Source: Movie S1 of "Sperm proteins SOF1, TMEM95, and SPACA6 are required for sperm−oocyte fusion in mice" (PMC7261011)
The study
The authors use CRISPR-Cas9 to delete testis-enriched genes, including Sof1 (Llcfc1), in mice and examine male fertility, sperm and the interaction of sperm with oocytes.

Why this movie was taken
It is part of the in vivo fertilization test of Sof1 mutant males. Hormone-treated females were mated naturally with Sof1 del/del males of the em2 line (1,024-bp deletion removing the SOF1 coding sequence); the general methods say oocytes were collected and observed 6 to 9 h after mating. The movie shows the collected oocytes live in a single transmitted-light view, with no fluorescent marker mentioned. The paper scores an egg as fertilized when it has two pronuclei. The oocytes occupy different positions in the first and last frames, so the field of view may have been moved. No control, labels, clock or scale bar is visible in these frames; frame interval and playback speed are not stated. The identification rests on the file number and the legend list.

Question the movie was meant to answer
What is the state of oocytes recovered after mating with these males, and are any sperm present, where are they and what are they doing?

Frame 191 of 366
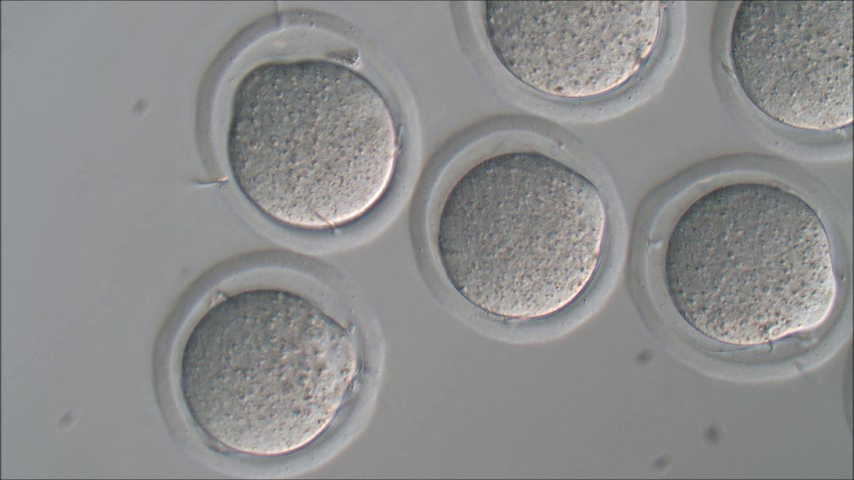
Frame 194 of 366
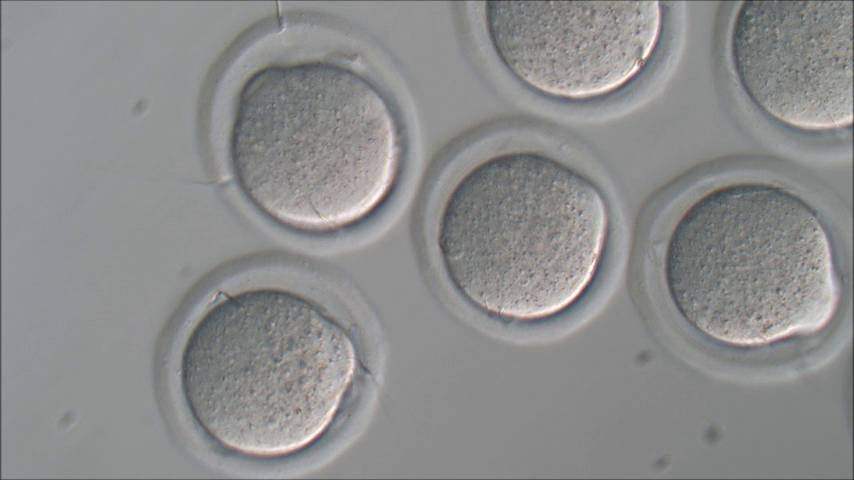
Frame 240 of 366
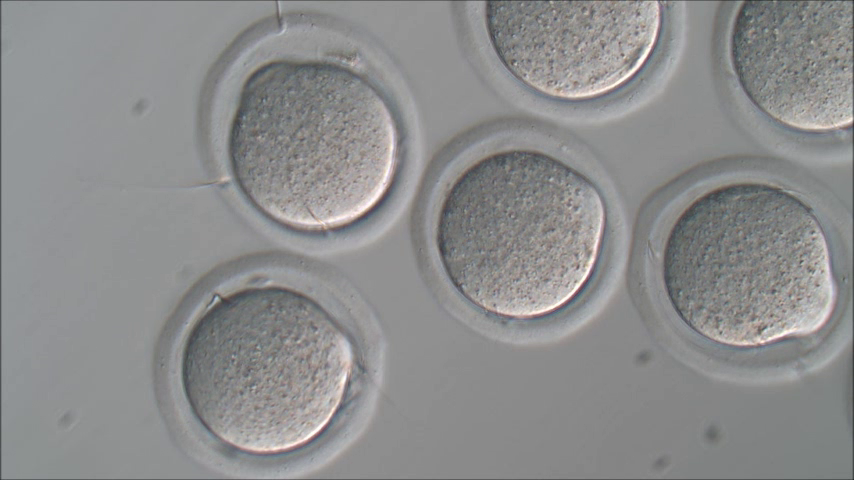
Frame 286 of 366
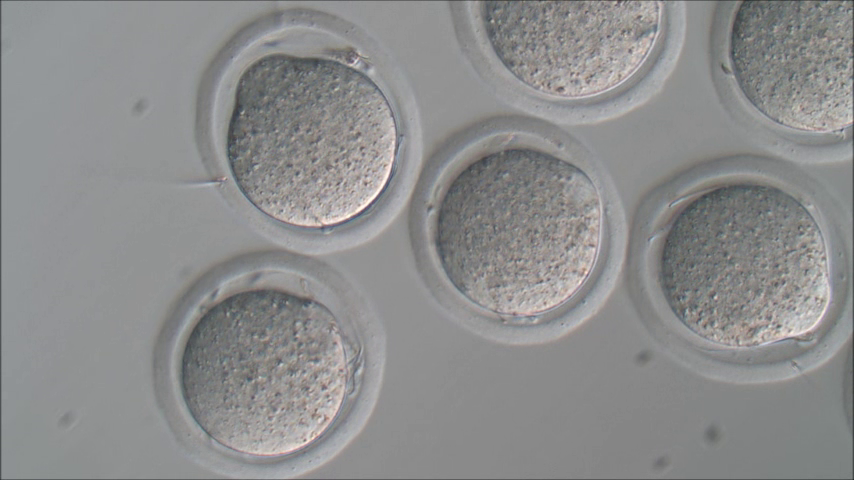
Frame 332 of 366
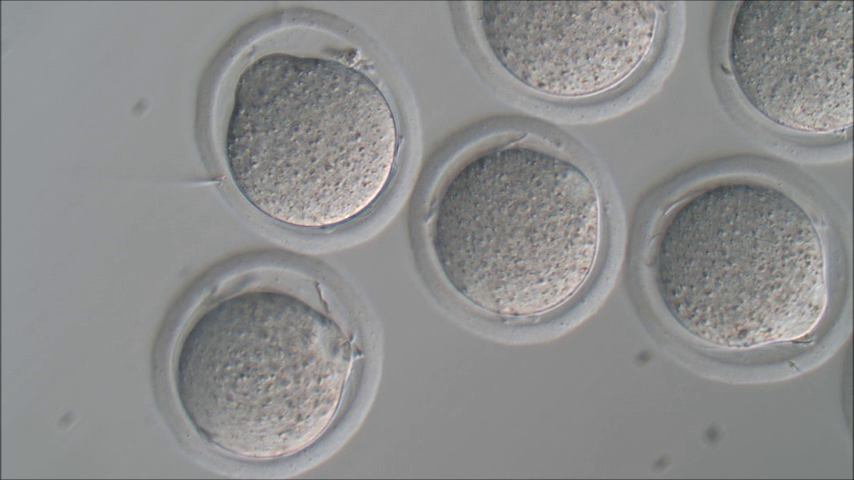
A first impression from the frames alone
The sperm cluster that stays put while the egg turns lies where a fine thread crosses the zona, so it may be anchored in a penetration slit. Seen: around frames 194-229 a thread runs outward across the zona beside the notch. In later frames the hooked cluster sits at the same place, and the granules and smooth patch turn past it (about 20 degrees by 332, about 25 degrees in 345-365). Inference: the cluster may hold its place because one or more tails are still in the zona. A held sperm would have a fixed base from which to push the cell. A shared entry slit could also explain why several thin bodies gather there. The notes proposed bracing against the zona but did not link it to the crossing thread.

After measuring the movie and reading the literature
Sperm stay still briefly while egg turns
In one mouse egg, a sperm whose tail appears to cross the egg coat and a nearby hooked sperm cluster each stay still while the egg turns, but only for part of the movie, and nothing shows that the tail anchors the cluster.

The decisive tests, depth imaging of the tail within the zona and removal of the zona, cannot be done from this movie. Two tests that could be done, position and holding to the end, came out against the proposed anchor.

The eggs come from females mated with Sof1 mutant males, whose sperm cross the zona but do not fuse. On one egg, a dark rod at the inner zona edge continues as a thin thread into the medium around frames 192-240. That is real. Its base moves two pixels or less by direct matching over frames 198-240, and the egg turns about 6-8 degrees over 226-240. Focus was changing, correlations were modest, and after frame 240 the direct match drifts by up to 13 pixels, so it cannot be followed further. Whether the thread goes through the zona or over it is unknown; a depth estimate failed.

The later hooked cluster lies about 18 pixels from that base, or 13 after allowing for zona drift, and is sharp at another focus setting. Over frames 306-337 it stays within a pixel while the egg turns about 20 degrees clockwise. From 348 to 366 it slides 13 pixels with the egg while the zona stays still. Strands in the gap also moved with the egg during the earlier turn. No thread is seen beside the hook in the averaged late frames, although it could be out of focus.

The count is one cluster on one egg. In the Tmem95 movie, two eggs turn about 173 and 62 degrees within still zonae. Another egg there has a hooked body and, at a separate site, a tail crossing the zona; both wander less than ten pixels. A hook therefore need not sit at a crossing tail. The other three movies could not test this, and no control male was filmed.

My preferred reading is a sperm briefly held at the zona and neighbouring sperm wedged in the gap that later slip. A shared slit, and any role in turning the egg, are untested. The source paper reports sperm accumulation; its figure for this experiment, S2F, is a bar chart of fertilization rates. Tail entrapment in the zona is already described in mouse, as is rotation of eggs by zona-bound sperm. What remains is a modest further example.

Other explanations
1. Hook and thread are one sperm, or sperm sharing one slit (first reader), about 15-20%. For: nearness; hook tip touches the inner zona edge and holds over 306-337. Against: offset, slip, no thread beside the hook in the late average, no slit visible.
2. Thread sperm lies above or below on the outer zona and only appears to cross, about 20% (compatible with the preferred reading of the hook). For: base sharp only off the equator. Against: the outer tail is also visible near equatorial focus. The depth estimate from granule sharpness was inconclusive.
3. Hook is polar body or debris, about 10%. Thin strands around it and changing shape favour sperm.
4. Fixity is a drift or focus artefact: under 5% for the hook in 306-337 (dish debris 0.4 px or less; zona and egg tracked separately); about 20% for the thread base in 226-240, because focus was changing.

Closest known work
Nearest, opened in passages: PMC12894720, live imaging of mouse sperm entering the perivitelline space. The flagellum may stay entrapped in the zona, which restricts and channels head movement on the oolemma; freed sperm move more freely. Same: a zona-trapped tail as a mechanical constraint. Left as new: only that, in a Sof1-mutant mating, sperm stay still for a time while the egg turns; a shared slit or anchored cluster is not shown.
PMC5335560, opened in passages: sperm bound outside the zona rotate eggs, mostly counterclockwise with occasional reversal. Different: here the egg turns inside a still zona.
PMC7295574 and PMC7093486: search openings only, not opened; fusion-blocked sperm past the zona, no anchoring mentioned there.

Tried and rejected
My first draft said the thread base is fixed over 185-246 while the egg turns 14 deg. Direct matching supports only 198-240, with egg turning measured as 6-8 deg over 226-240, so the claim was narrowed. Adaptive tracking can hide slow drift and change of structure with focus. Granule sharpness for depth was inconclusive. Automatic thread finding jumped to background outside about 192-240 and at some radii within it. Zona circle fit scatter was 6.5-7.7 px, so angles use an assumed centre. Zona-ring correlation between distant frames was ambiguous. One so-called zona template followed the egg margin and was dropped. Granule templates at one position showed no motion over 230-249, against the polar correlation; this was judged insensitive but is a contrary result. The first S4 ring script returned no numbers; rerun in a check.

